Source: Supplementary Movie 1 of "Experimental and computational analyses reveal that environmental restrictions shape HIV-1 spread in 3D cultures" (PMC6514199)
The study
The authors embed primary human CD4 T cells in collagen gels of different density, follow virus spread, virus particles and single cells, and combine these measurements with mathematical models.

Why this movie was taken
It belongs to the single-cell motility analysis, in which infected and uninfected cells are filmed in dense and loose collagen. This one shows mock-infected (uninfected) human CD4 T cells in dense rat tail collagen I (label top right). The cells were stained with a PKH dye, but the movie is bright-field, one panel, wide-field, 10x objective, so cells lying at different depths in the gel are seen in a single plane. Coloured lines are the computed tracks of individual cells; the meaning of the line colours is not stated. One frame every 30 s for 25 min; clock top left in min:s. Scale bar 50 µm.

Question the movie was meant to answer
How do uninfected CD4 T cells behave in dense collagen over 25 min, in terms of position, path and speed?

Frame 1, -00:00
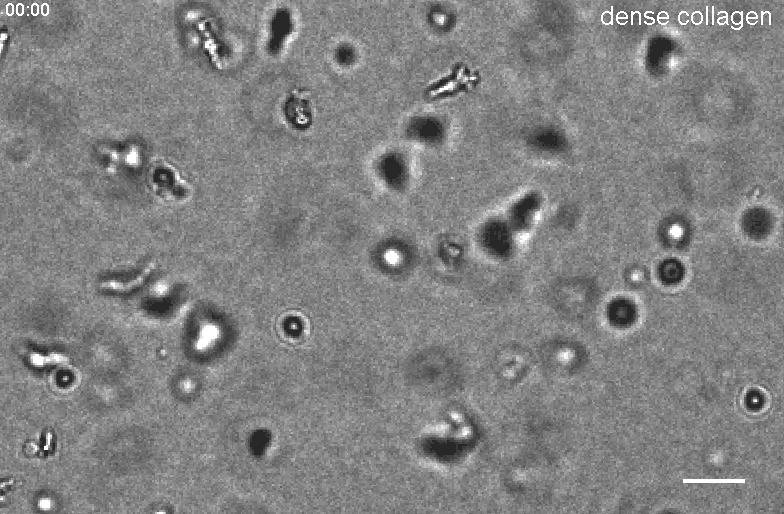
Primary human CD4 T cells, uninfected here, are suspended in a dense mesh of rat tail collagen I whose fibres are not resolved at this magnification. In other work, T cells move through such matrices in an amoeboid way: actin polymerisation pushes the front into gaps between fibres, myosin II contraction squeezes the nucleus and rear through, and strong integrin adhesion or matrix digestion is largely dispensable. Denser collagen means smaller pores, so the nucleus, the stiffest part, often limits passage. Filming every 30 s tests how far, how straight and how steadily cells travel under this confinement, giving the baseline for infected cells.

At time zero the population already looks mixed. Several cells are polarised: one near the top is stretched to roughly 40 µm with an irregular, lobed end, and others to the left are elongated or bent, shapes that suggest crawling along or squeezing through the mesh. Others are compact and round, probably resting, arrested or dying; shape alone cannot tell which. The dark or bright blurred bodies are mostly cells at other depths, so apparently touching cells, such as the central pair, may not be in contact. No tracks are drawn yet, so motility remains an inference from shape.

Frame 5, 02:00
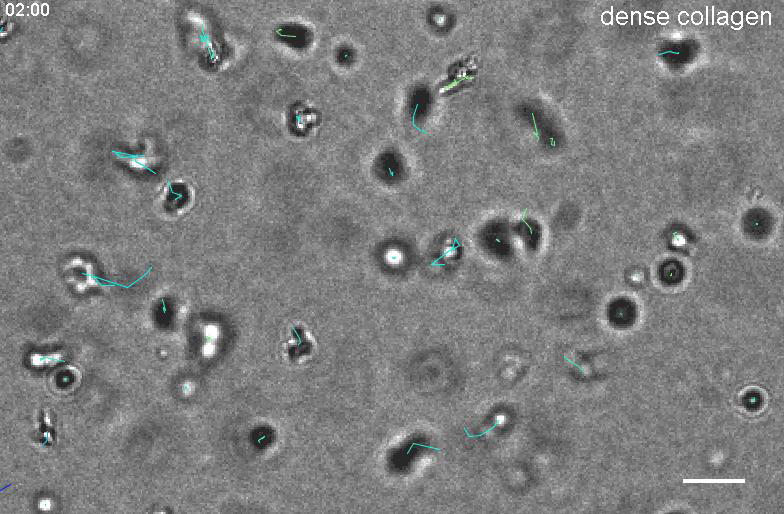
The uninfected T cells split into fast migrants and cells that barely move, so this dense collagen permits rapid amoeboid travel without engaging every cell. The elongated cell at the left crawls about 35 µm in 2 min, then bunches into a lobed shape. One apparent cell near the bottom resolves into two leaving in opposite directions, the smaller at a similar pace, with no sign of a shared directional cue. Several round cells on the right stay within a few micrometres.

Roundness does not always mean arrest: a compact cell left of centre sprouts a protrusion within 30 s, elongates by 01:00 and shifts downward, probably through local actin assembly and contraction. The lobed cell near the top extends a second branch at 01:00 and withdraws it with little net progress, perhaps probing alternative pores.

Some jagged tracks overstate movement: one blurred cell carries two tracks, and the zigzag beside the central pair may join separate features.

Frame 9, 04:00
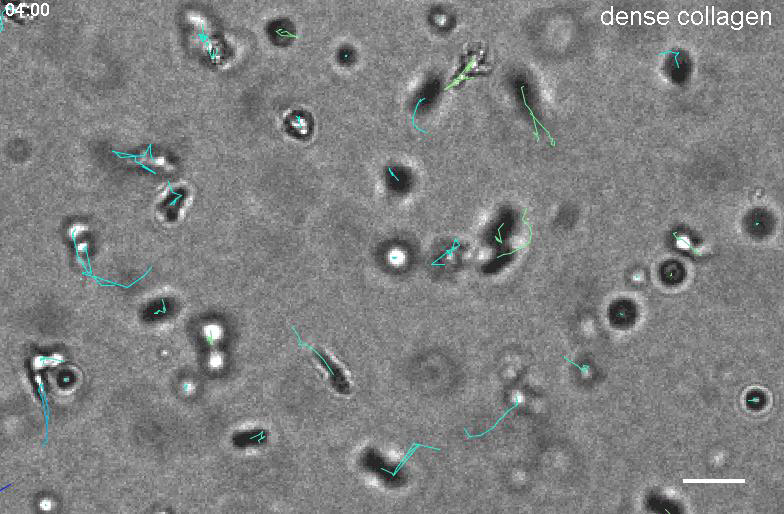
Individual T cells switch between stalling and fast crawling within minutes, so being slow at one moment does not mark a separate non-motile class. The compact cell left of centre first bends and redirects its front, rounds up at 03:00, then stretches to about 40 µm and glides diagonally, covering roughly 35 µm in 2 min. Its slender, straight shape suggests it has found a passable gap, with actin-driven extension at the front and contraction behind; the fibres that would confirm this are not visible. The cell in the lower left corner likewise lengthens at 02:30, then travels some 40 µm toward a neighbour.

Turning appears to involve choosing between fronts: the far-left migrant forks, then keeps the arm roughly perpendicular to its earlier path and advances more slowly. In the central pair, one cell sweeps around or past the other, but different depths could mimic contact. Several round cells at the right remain in place, so pausing in others lasts longer. They are not all inert: at 03:30 the compact bright cell above the round one pushes out a process roughly 15–20 µm long while its body stays put.

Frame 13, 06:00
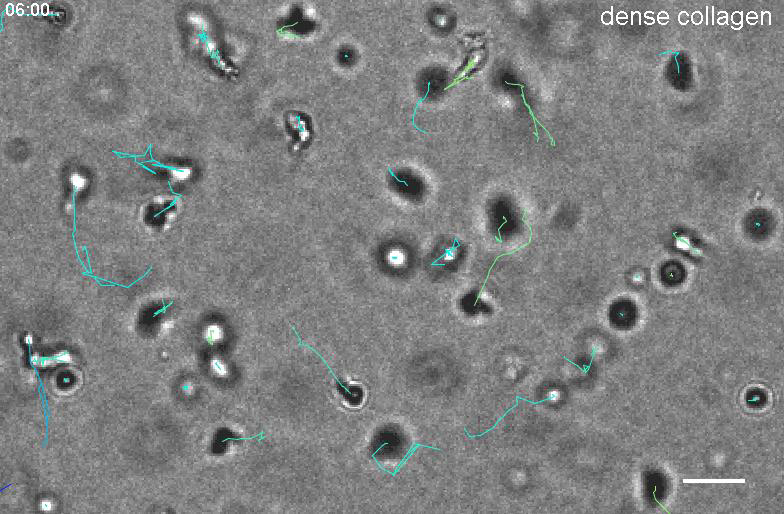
Leaving a stall looks like repolarisation followed by a run, and the uninfected T cells pass through this cycle at different times. The lower cell of the central pair is compact at 04:30, elongates at 05:00 and crawls roughly 35 µm away over the interval. Its front then splits into two lobes and it slows by 06:00, probably testing pores that its nucleus cannot yet enter. Its partner stays behind, so any contact between them did not hold the migrant.

The diagonal glider does the reverse: it shortens, rounds up and stops after another 20 µm or so. This shows that a passable path does not guarantee persistence. The far-left migrant, slow after its turn, now runs about 40 µm fairly straight. The lower-left migrant meets the end of a stationary, bright rod-shaped cell and is lost against it at 05:00; several thin protrusions fan out there at 05:30, whose owner cannot be told, and by 06:00 it emerges on the far side, roughly 35 µm on. The neighbour therefore neither stopped it nor was displaced. At the right, the bright cell keeps pushing its process out while its body and the round cells barely move.

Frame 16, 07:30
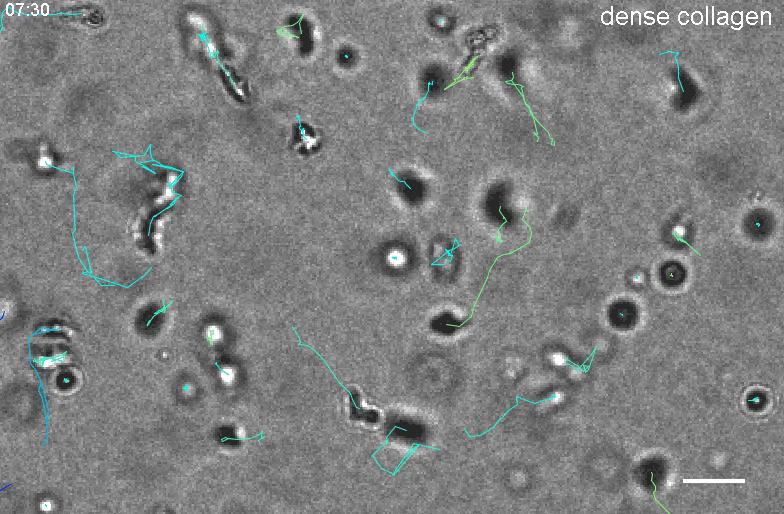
Turning again comes from a change of leading front. The central migrant resolves the split front seen at 06:00: it stretches along its old path at 06:30, puts a lobe out sideways by 07:00, then gathers into that lobe and heads off roughly at a right angle, covering about 30 µm in 90 s. The far-left migrant also bends before its body follows, turning sharply over a similar distance. Having passed the stationary rod, the lower-left migrant bends too, and now lies parallel to the rod. Losing one front while another pulls forward would fit cells steering around tight pores, though spontaneous repolarisation would look the same.

The diagonal glider's stop was only a pause: it lengthens and bends into an L, with its front now advancing sideways beside a blurred neighbour that is itself moving. The long body near the top extends its lower tip about 20 µm while its upper end stays put, so this is stretching more than translocation, unless it is two cells in line. The S-shaped body at upper left is two cells, separate at 06:00, whose ends now overlap. At the right, the bright cell has withdrawn its process without a run, and the round cells remain in place.

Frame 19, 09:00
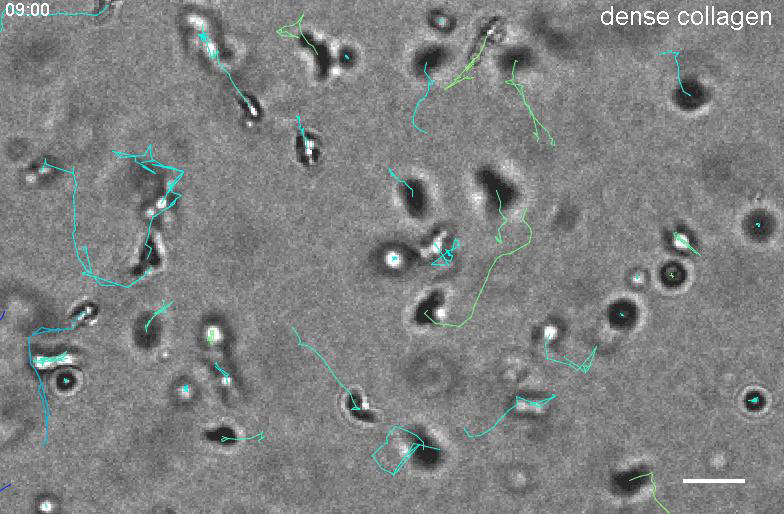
The uninfected T cells keep cycling between runs and stalls, and two crowded groups separate, so close neighbours do not hold them. The long body near the top was probably two cells in line: the lower one pulls clear by 08:30 while the upper stays, which favours the two-cell alternative in my last note over one stretching cell. The lower-left migrant keeps the heading it took at its turn, clears the end of the stationary rod by 08:00 and crawls roughly 30 µm in 90 s. Its route has thus bent around the rod, as if steering past an obstacle, though a different depth could also explain why the rod never moved.

A front can also fail. The diagonal glider withdraws its sideways arm by 08:00 and ends compact with little displacement. The central migrant slows to about 15–20 µm in 90 s, with its body curling back, while its former partner elongates and shifts the other way. Near the top, another cell reaches toward a round cell, then bends beside it without displacing it; the two may lie at different depths.

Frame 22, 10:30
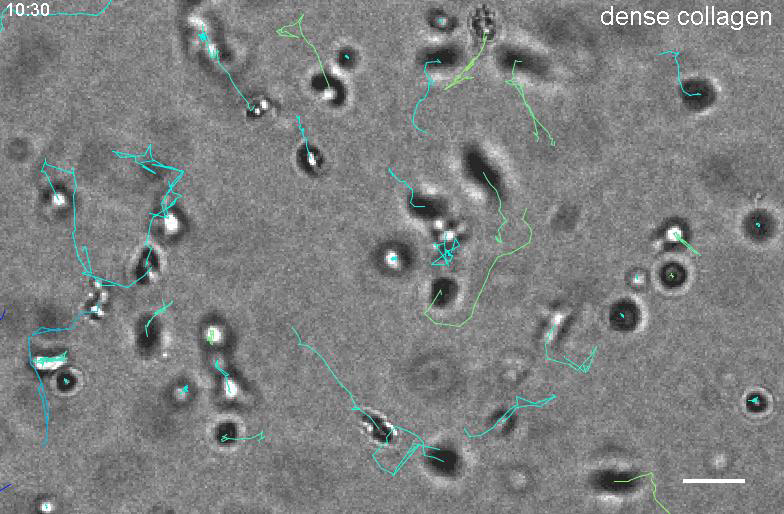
Uninfected T cells that stop do not necessarily lose their heading: after its sideways arm failed, the diagonal glider elongates by 09:30 and resumes its old diagonal for about 20 µm. Either its front–rear polarity survived the pause or the local pores favour that axis; the movie cannot separate these.

Other cells restart on a new heading. The central migrant uncurls by 09:30, moves about 20 µm at a sharp angle to its last path, then rounds up by 10:00 and stays put. The far-left migrant turns back, covering about 25 µm roughly parallel to its earlier leg. A cell in the lower right nearly retraces its own track, perhaps reusing a known gap, though depth is hidden.

The cell bent beside the round neighbour near the top slides about 25 µm past it and curls, so that neighbour did not hold it. The freed lower-left cell is now bunched and slow, so its run was brief. The round cells at the right remain in place.

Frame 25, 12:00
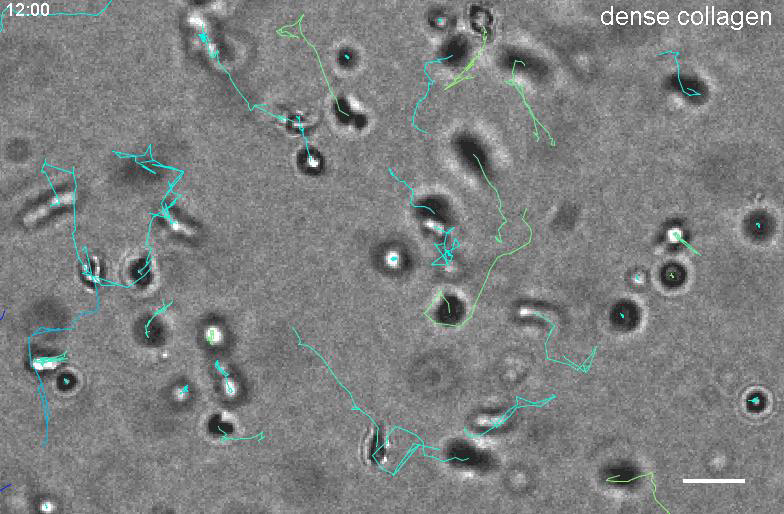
Uninfected T cells again choose between competing fronts, and this interval shows what that choice costs in displacement. A cell in the lower right, which had been heading up, forks by 11:00; one arm then wins, and the body lines up behind it as a curved rod, roughly at a right angle, after about 20 µm. The far-left migrant also puts out new lobes and stretches to roughly 40 µm across its last path, but its track barely advances, so this is repolarisation or stretching so far.

The cell that slid past its round neighbour becomes three-pronged at 11:30, then two lobes joined by a waist as it moves on. That shape would fit squeezing through a tight pore, though neither nucleus nor fibres are visible.

The bunched lower-left cell runs again, about 25 µm upward, so its stall was temporary. The diagonal glider leaves its old axis and turns downward, weakening the idea of a lasting heading. The central migrant backtracks only slightly, and the round cells at the right remain still.

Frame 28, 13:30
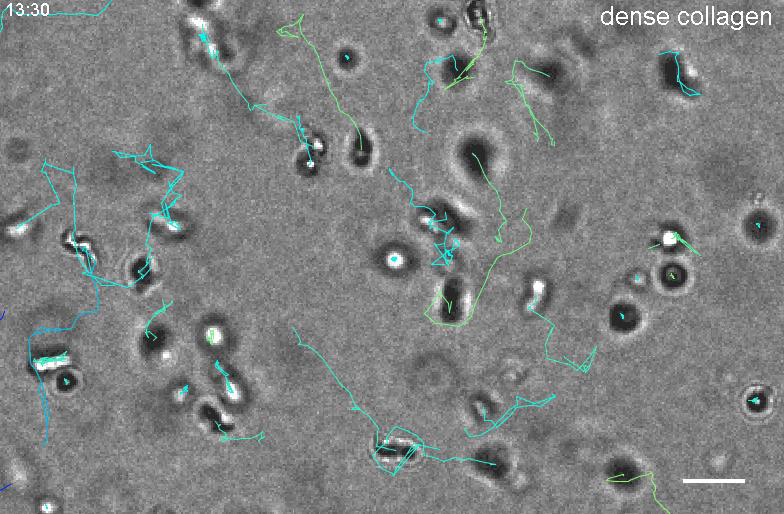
Repolarisation in these uninfected T cells can lead to a run or come to nothing. The far-left migrant, stretched across its old path at 12:00, now crawls along that new axis: its body reaches a new site by 13:00, its track gains about 35 µm, and it then nearly stops. Its stretching was therefore the start of a turn. The curved cell in the lower right does the opposite: the arm I called the winner shortens by 12:30, and by 13:30 the cell points back toward its earlier upward heading with little displacement.

The two-lobed cell near the top gathers itself, flares a broad front at 13:00, then draws up into an oval, advancing about 30 µm. This fits a front widening beyond a narrow pore, followed by rear contraction, though no pore is visible. To its left, the cell that pulled clear of its neighbour at 08:30 reaches a compact, nearly stationary cell by 13:00 and overlaps its edge at 13:30.

The lower-left migrant creeps about 20 µm along the route the far-left migrant took between 02:00 and 04:00, which could be a shared gap or a coincidence of projection. The central migrant elongates without leaving its site, and the diagonal glider swings sideways by about 15 µm. Most round cells at the right remain still.

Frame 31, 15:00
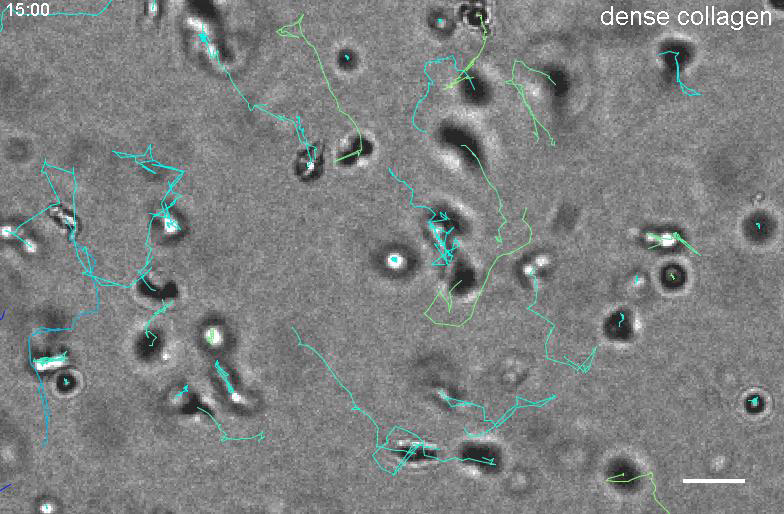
Starting a front and moving the body come apart again in these uninfected T cells. The central migrant breaks its stall: its upper end widens into two lobes by 14:30, then the body follows the right-hand one, roughly 20 µm back toward ground it had left. The cell in the lower right that had returned to its upward heading now makes good on it, covering about 25 µm, though its front keeps splitting, as if competing protrusions are never fully suppressed. The near-top cell that had drawn into an oval bends sideways by 14:00 but hardly shifts, so the spur on its track is mostly a protrusion. Beside it, the migrant that reached the compact cell no longer shows a separate outline by 15:00, so the two now overlap in projection.

In the right-hand group, the compact bright cell that extended and withdrew a process earlier now extends on the opposite side into a rod, again with little net displacement. A dark round cell below it, still until now, reshapes and drifts by several micrometres, so it too can deform, probably by actomyosin activity. Other round cells there remain still; whether they are paused or dead is undecided.

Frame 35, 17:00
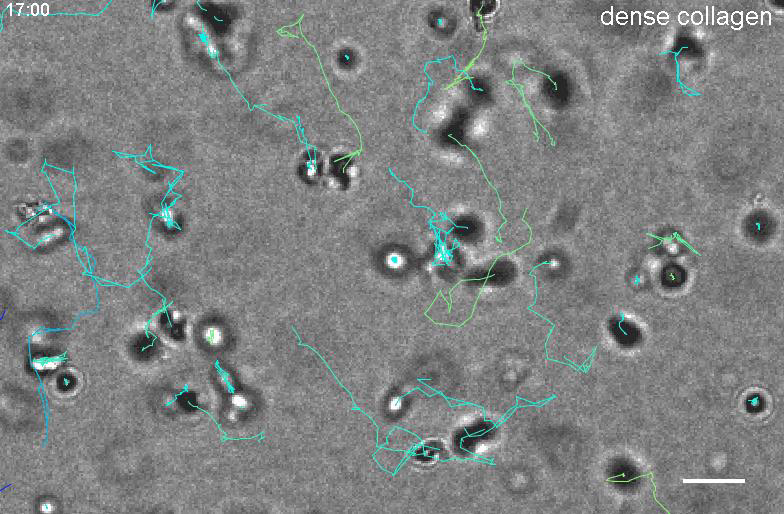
The uninfected T cells show both halves of the migration cycle here: extension at the front, then gathering of the body behind it. The central migrant sustains its restart, lengthening sideways by 15:30, shortening at 16:00 and stretching again by 16:30 while covering about 25 µm. It crosses its old path rather than retracing it, so it is not simply reusing its own gap. The split-front cell to its right resolves its choice: the right-hand lobe extends, then the body gathers into it, probably by rear contraction, with only a modest advance. The dark, formerly round cell below the right-hand group stretches to about 40 µm at 16:00 and shortens again by 17:00, so long-lasting roundness did not mean it was inert.

A crescent-shaped cell at the left straightens and crawls about 30 µm downward between neighbours. At the far left, the far-left and lower-left migrants slide past each other in opposite directions, again without an obvious shared cue. The near-top cell branches but still advances about 20 µm, ending beside the compact cell and its overlapping partner.

The right-hand bright rod retracts by 15:30, then changes shape beside its round neighbour; the track barely moves, so its earlier extension did not become a run.

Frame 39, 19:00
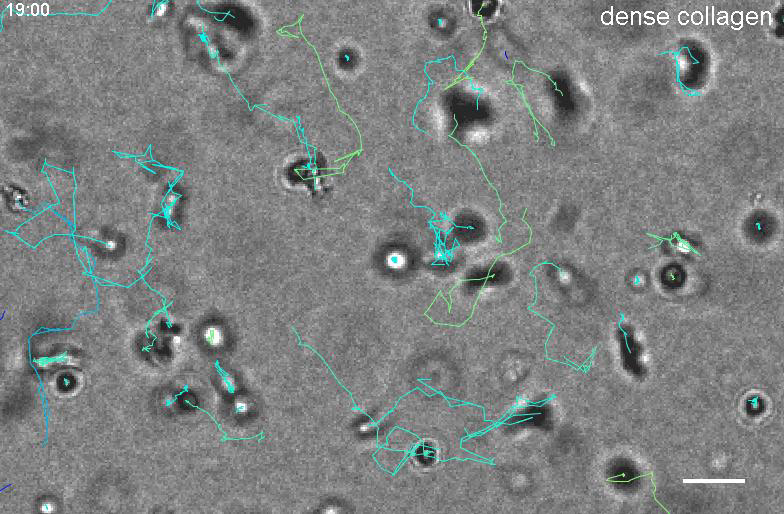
A failed extension can be followed by a successful one. The dark cell below the right-hand round group, which had stretched and shortened again, elongates by 18:00 into a rod a little over 40 µm long and now shifts about 15 µm.

Elsewhere, runs follow the extend-and-gather cycle. The far-left migrant covers about 50 µm, then shortens. A lower-central cell, the smaller of the two that parted near the bottom at the start, stretches into a thin rod by 18:00, narrows into a beaded shape, and gathers about 30 µm away, consistent with squeezing through a tight pore. Its larger, dark former partner lengthens and crawls about 50 µm. That cell leaves its own track and instead runs within about 12 µm of the route the smaller one used out and back earlier. A shared passable zone is possible, but the two differ in focus and may lie at different depths.

In the pair left of the top centre, the near-top cell moves onto its neighbour's position, where an earlier migrant already overlaps a compact cell; this may be contact or just different depths. The bright right-hand rod extends again at 18:30 and partly retracts with little displacement, so protrusion still does not become a run.

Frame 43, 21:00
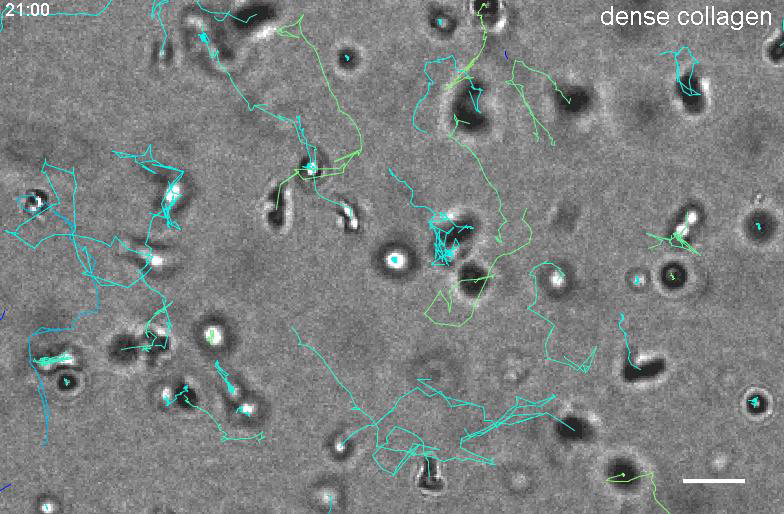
The uninfected T cells again part after close overlap, so even if they touched, contact did not arrest them for good. The group left of the top centre puts out protrusions in opposite directions by 19:30, then resolves into two leaving cells that each crawl about 40 µm, while a compact body stays between them. This matches the three cells that came together: a compact one, a migrant that reached it by 13:30, and a second that arrived around 18:00. Which of them left on which side cannot be told, because they were merged in projection.

Turning by changing fronts recurs. The dark cell below the right-hand round group, a straight rod until 20:00, bends at 20:30 and lies roughly at a right angle by 21:00. The bright rod swaps its sideways protrusion for an upward one, and its body now begins to follow, still only a short shift.

Stalls and starts also stay unsynchronised: the central migrant shortens and rounds up by 20:00, then stops, while the former diagonal glider, compact at 19:00, elongates and moves about 15–20 µm downward. Most right-hand round cells remain still.

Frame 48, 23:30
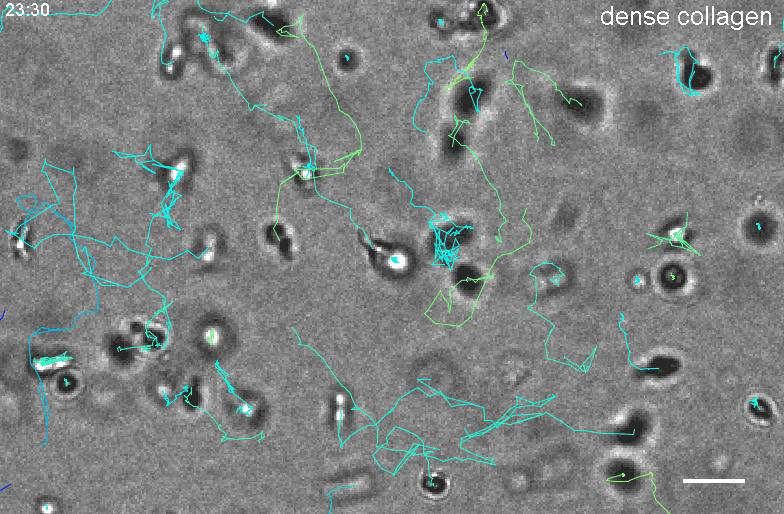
Migrating T cells do not necessarily bypass a neighbour. The right-hand cell of the two that parted after overlapping stays bunched until 23:00, then reaches a bright, round, stationary cell within 30 s, trailing a thin tail. The tail suggests the rear has not yet been drawn in. The round cell does not shift; contact is possible, but depth remains hidden.

Runs elsewhere are fast. The dark cell in the lower right that had run along its former partner's route elongates and covers about 45 µm over new ground, then bends upward. At the left, one cell covers about 45 µm and another about 30 µm in different directions, still without a shared cue. The former diagonal glider rounds up by 22:00 and stalls, while the smaller lower-central cell beside it stretches and advances about 25 µm upward.

The bright rod withdraws its upward protrusion and rounds up by 22:30, so the body movement I saw beginning at 21:00 did not become a run. At upper centre, the large dark body resolves into two cells, which accounts for some of its apparent branching.

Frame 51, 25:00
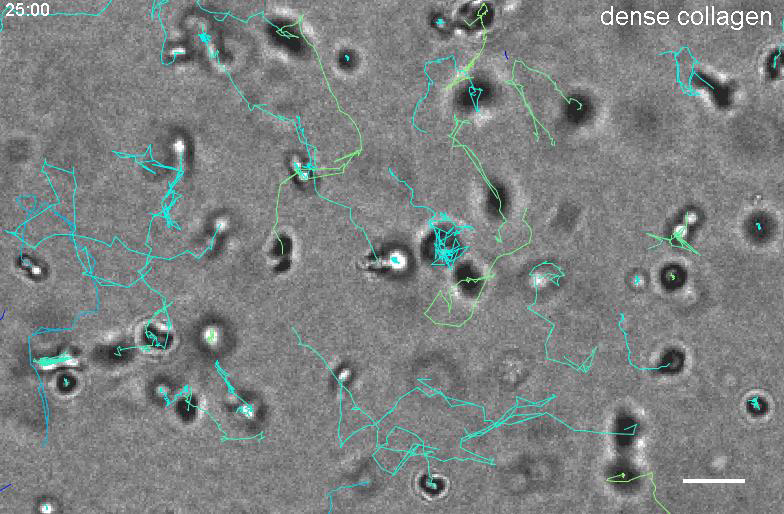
The film ends with the uninfected T cells still cycling between runs and stalls. The clearest run belongs to the lower of the two upper-centre cells: after a pause it stretches, then covers about 50 µm, mostly after 24:00, almost exactly back along its own earlier track. This is the strongest support here for reuse of a passable gap, though depth is hidden and the gap itself is not seen.

The smaller lower-central cell lengthens until 24:30, then gathers at its upper end, about 25 µm on, probably by rear contraction. The upper-right cell becomes a rod and advances a similar distance. The dark lower-right cell that had just run instead swings its axis and stalls above a neighbour. The migrant that reached the bright round cell bends and stays beside it; contact or confinement could explain this. The bright rod extends and holds a front without moving its base.

Over 25 min, dense collagen thus permits fast but intermittent, often redirected movement, while several round cells never leave their sites.

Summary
Uninfected CD4 T cells move through this dense collagen by repeated cycles: a front extends, the body gathers behind it, and the cell then runs, turns or stalls. In other work, actin assembly drives the front, myosin II contraction draws in the nucleus and rear, and pore size limits passage. Here only cell shape and position are visible. Some cells cover about 35 µm between 00:00 and 02:00, while several round cells barely shift. Individual cells change state: the diagonal glider runs by 04:00, stops by 06:00 and resumes by 10:30. Turns often follow fork-and-choose behaviour, as when the central migrant gathers into a side lobe by 07:30. Some fronts fail and some choices reverse (09:00, 13:30). A long-round cell stretches at 16:00, shortens, then elongates and moves from 18:00, so roundness need not mean inertness. Three cells that overlapped left of the top centre separate by 21:00: two leave and one stays. By 25:00 runs and stalls continue unsynchronised, and several round cells have never left their sites.

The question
The movie answers this partly. In position, the cells range from fixed (some round cells at the right, 00:00 to 25:00) to widely displaced. Paths are winding, with sharp turns and some backtracking: the far-left track at 25:00 adds up to roughly 400 µm but ends only about 65–90 µm from its start, if its identity held. Speed is intermittent, with runs of about 10–20 µm/min, occasionally faster (about 50 µm in the last minute for one upper-centre cell), broken by pauses. The frames at 07:30, 12:00, 19:00 and 25:00 show this best. Projected depth, jagged tracks and possible identity swaps prevent reliable averages. In the paper's companion film of loose collagen, tracks look longer and straighter, though some round cells stay fixed there too; one field of each cannot establish the effect of density, and this film says nothing about infection.

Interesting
Cells sometimes return along their own tracks (lower right by 10:30, upper centre at 25:00), and sometimes follow a route another cell used earlier (lower-left migrant around 13:30, dark lower-right cell by 19:00). They may share passable gaps or slightly widened channels. Confidence is moderate for the own-track returns, low for the shared routes, where the cells may lie at different depths, and low for the cause; 3D fibre reflection imaging with simulated random turning as control could test it.

Protrusion is often uncoupled from displacement: the bright right-hand cell extends first at 03:30 to 06:00, then repeatedly from 13:00 to 25:00, in several directions and without a run. Its nucleus or rear may be trapped, or front–rear coordination may fail. I am confident of the behaviour, not the cause. Nuclear and actin reporters, pore-size changes and myosin inhibition could separate these.

Migrants twice end at a stationary cell. One reaches a compact cell by 13:30 and seems to stay about 6 min before two cells leave; another reaches a bright round cell by 23:30 and is still there at 25:00. This could be adhesion, confinement or chance overlap at different depths. Confidence is low, from two cases; 3D imaging with viability dye and integrin blockade would help.

